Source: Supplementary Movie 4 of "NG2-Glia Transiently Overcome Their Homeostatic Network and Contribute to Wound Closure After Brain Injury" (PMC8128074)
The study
The authors make a small stab wound in the somatosensory cortex of adult mice and image the same living, anaesthetised animals repeatedly through a cranial window by two-photon microscopy, to follow individual NG2-glia (oligodendrocyte progenitors) after injury.

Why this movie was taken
It lets the same area around a lesion be compared across days. Mice are Sox10iCreERT2 x CAG-eGFP; after tamoxifen, oligodendrocyte-lineage cells (NG2-glia and mature oligodendrocytes) express eGFP (green to cyan here). Red is Texas-Red dextran injected into the blood to label vessels, which serve as landmarks. Single panel, labelled in days post-injury (dpi): 0, 2 and 4 dpi, with 0 dpi about 30-45 min after surgery. Each image is a projection of a 22.5 µm deep stack; stated field 330 x 300 µm, although the frame is nearly square, so scale is approximate. The caption says only "lesion"; whether it is the punctate (about 0.1 mm) or larger (about 1 mm) wound is not stated.

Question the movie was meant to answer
Do the labelled cells near the lesion change over the first four days, in what ways, and do all of them behave alike?

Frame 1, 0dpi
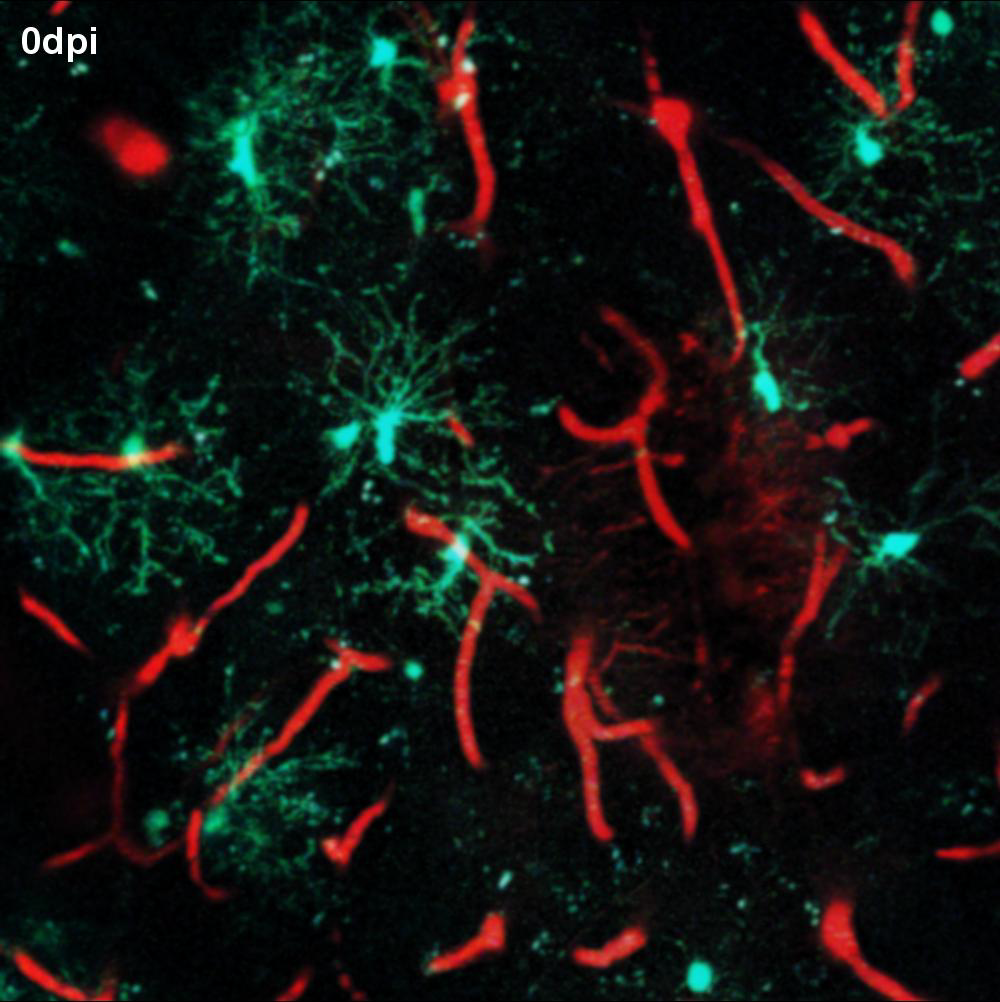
This is adult mouse cortex with a fresh stab wound, seen less than an hour after the stab broke its capillaries. The blood-brain barrier normally keeps dextran inside vessels, but here it has leaked into a hazy patch right of centre, marking the probable lesion core, while most surrounding capillaries remain sharply filled.

The eGFP reports oligodendrocyte lineage, not cell stage. Cells with small somata and fine, branched arbors are most likely NG2-glia. In uninjured cortex, these progenitors occupy largely separate territories, survey them with motile processes, and divide slowly to renew themselves or make oligodendrocytes. Compact, round somata with few visible processes could be mature oligodendrocytes, or cells only partly within the stack.

Left of the lesion, NG2-glia still spread arbors in many directions, including one lying against a capillary and a bushy one with a compact soma close beside it, probably an oligodendrocyte neighbour. This stack is thin: a deeper stack of the same area adds a rounded soma just above the upper-left cell and a dim one beside the upper-right cell. The leaky core contains almost no labelled arbors; cells there may have been destroyed or never labelled. Cells along its far side look elongated or lopsided, but without a pre-injury image this cannot be called a response.

The surviving NG2-glia thus look close to baseline. In other work NG2-glia enlarge, migrate to lesions and then proliferate (PMC10409806); following these individuals tests which do so.

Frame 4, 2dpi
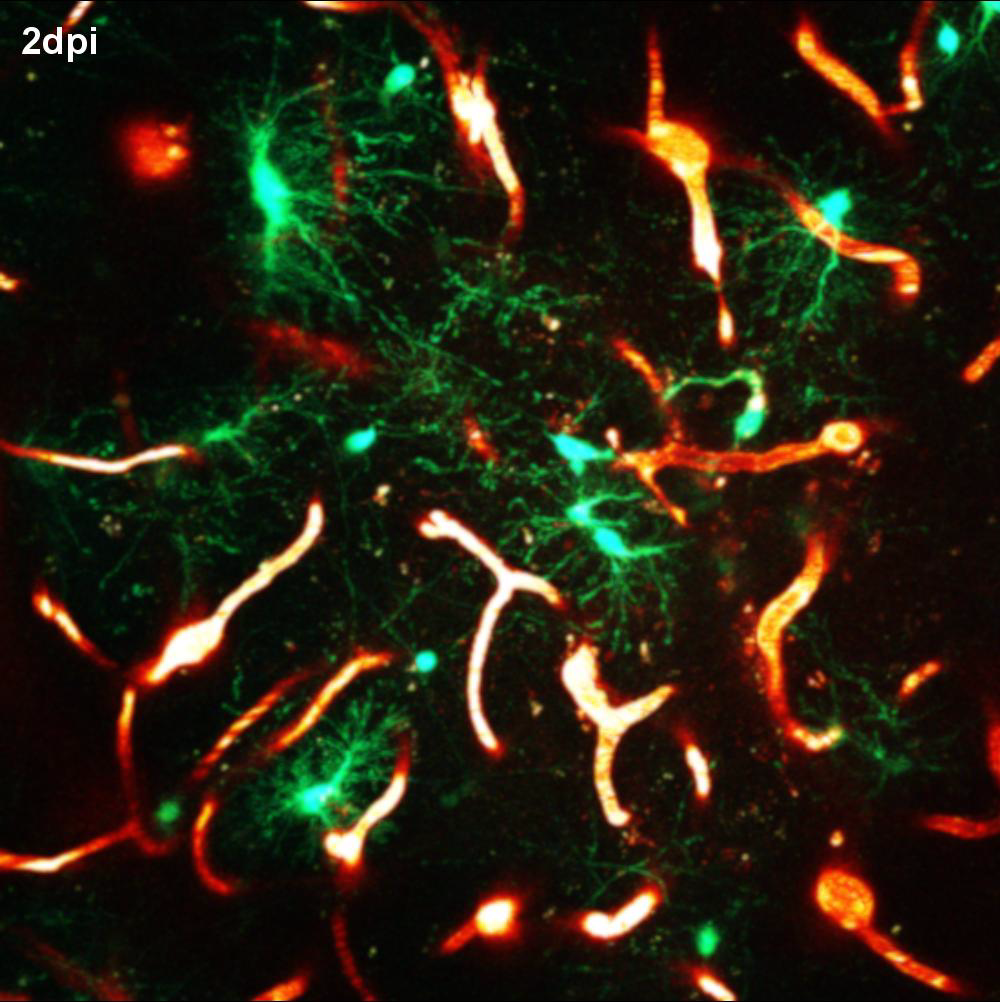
By two days, NG2-glia are reacting, but not uniformly. Left of the lesion, the two branched somata, including the one on the capillary, have left their places, and three bright somata now sit roughly 40-60 µm nearer the core. Migration probably explains this, but identities are uncertain: arbors without somata still fill part of the bushy cell's ground, and a deeper stack of this area shows two dim somata there, one only about 25 µm from its old place. Two of the bright three lie side by side, so a division is possible but unseen.

The lower-left soma now lies about 30 µm closer to the core. The upper-left cell stays near its vessels, but its soma and thick processes cover almost twice the area, suggesting hypertrophy. A thick process now points lesionward from the cell on the far-left capillary. The upper-right soma also lies nearer the lesion, on a capillary, although a dimmer soma was already near that spot outside the 0 dpi plane. Beside the core, the elongated cell keeps its place while its process becomes long, thick and curved. The far-side cell has left this plane; the deeper stack shows a soma about 30 µm lesionward, possibly the same cell.

Several compact round cells hold position, as expected of mature oligodendrocytes.

The textured dextran leak no longer stands out, though a faint glow remains in the core, and core capillaries are rearranged, consistent with early vascular repair; brighter vessels may only reflect fresh dye or display settings.

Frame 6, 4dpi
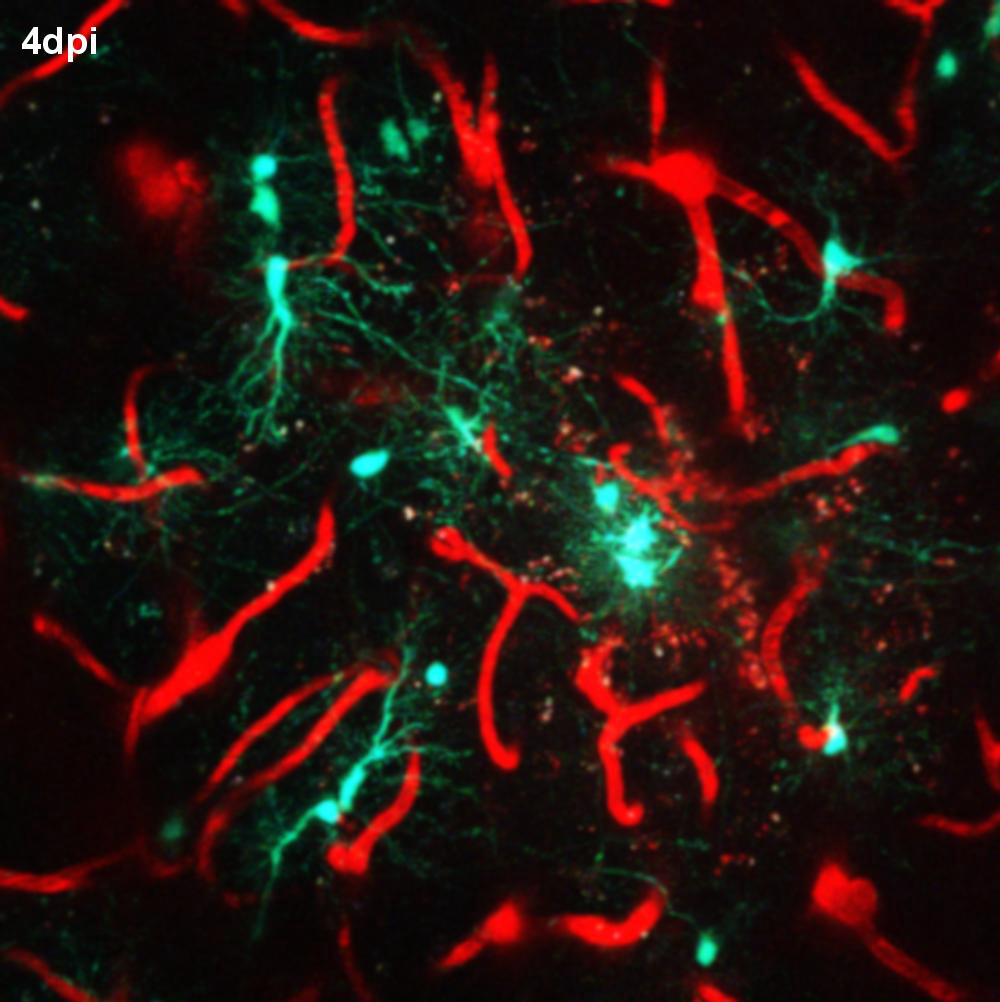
Between two and four days, proliferation probably joins migration and hypertrophy, and NG2-glia still respond individually. The bushy lower-left cell has been replaced by two adjoining somata with processes extending in opposite directions, and the single cell at the upper margin, left of centre, by two dim, adjacent somata. Division fits both sites better than coincident arrivals. Where the upper-left cell had enlarged, a compact soma now lies about 25 µm from a cell whose arbor points away from it. These could be daughters, or an oligodendrocyte that the enlarged cell had hidden and then left behind. The rounded soma in line above them is not new: a deeper stack shows it there since 0 dpi. No mitosis was captured.

Beside the core, the trio remains three cells, perhaps 8-14 µm from their earlier places, with short, dense processes. The upper-right cell has moved a further 8 µm or so lesionward and has a sparser arbor with one long process. A bright soma now touches the lower-right capillary; a cell lay about 20 µm away at 2 dpi, so it probably migrated. Left of the core, a branched soma enters view where only its arbor was in plane before. The far-left capillary cell no longer shows its thick process. The curved-process cell is gone; an elongated cell about 45 µm away, along the capillary, may be the same one.

Several compact cells hold position, again as expected of mature oligodendrocytes. Dextran puncta, already denser near the core at 2 dpi, now crowd around it, possibly leaked tracer taken up by unlabelled phagocytes; the display change prevents comparing amounts.

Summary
NG2-glia normally keep an even density through division, loss, migration and self-repulsion (PMC5903643); injury can shift these progenitors into repair. At 0 dpi, tracer leaking from broken capillaries marked the probable lesion core, and branched NG2-glia beside it still spread arbors in many directions. By 2 dpi the leak no longer stood out. Two branched somata left of the lesion had gone from their places, three bright somata lay nearer the core, and the lower-left soma had shifted about 30 µm lesionward, so migration is likely. The upper-left cell's soma and thick processes covered almost twice the area, consistent with hypertrophy. By 4 dpi two adjoining somata replaced the lower-left cell and two more replaced a cell at the upper margin, so both probably divided; the upper-left cell may have divided too, but one of the three somata lined up there had been present all along. The trio remained beside the core with short, dense processes. Several compact round cells, probably mature oligodendrocytes, stayed in place throughout. Signals from damaged tissue, vessels and phagocytes probably drive the NG2-glia, but this movie labels none of these signals or the phagocytes.

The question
The movie answers partly. Labelled cells near the lesion do change, and not alike. Comparing 0 with 2 dpi supports hypertrophy (upper left), lesionward processes (far-left capillary cell) and probable migration toward the core (left of the lesion, lower left). Comparing 2 with 4 dpi supports probable division (lower left and upper margin; less securely upper left). The upper-right cell lies nearer the lesion, then thins its arbor, without apparent division, while several compact cells keep position and shape. Two-day gaps leave identities, routes and mitoses unseen. The 22.5 µm stacks are not perfectly depth-matched: a companion 60 µm projection of the same area shows that some cells and vessels that seem to appear or vanish lay just outside the plane. One region, with no pre-injury image or uninjured control, cannot give response frequencies or prove that injury caused each change.

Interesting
First, the ground left of the core was not simply emptied and refilled. The branched cell that appears there at 4 dpi has a dim counterpart within about 10 µm at 2 dpi in the deeper stack, roughly 25 µm from the old bushy soma. That cell may have moved only a short way while others supplied the trio, or a neighbour may have arrived early. Confidence is high that a cell was there by 2 dpi and low for its origin; daily deep stacks with multicolour clonal labels would test this.

Second, a capillary spans the upper core at 2 and 4 dpi where only fragments were filled at 0 dpi, even in the 60 µm projection. Restored flow seems likelier than new growth within two days. Confidence is moderate, because the tissue also deforms; line-scan blood-flow imaging and an endothelial reporter would separate these.

Third, puncta are already denser near the core than in distant tissue at 2 dpi and crowd around it at 4 dpi. Phagocytes may have taken up leaked dextran and gathered there. Confidence is moderate for the clustering and low for the cell type, since autofluorescent debris could contribute; a microglia/macrophage reporter, CD68 staining and a dextran-free control would test it.

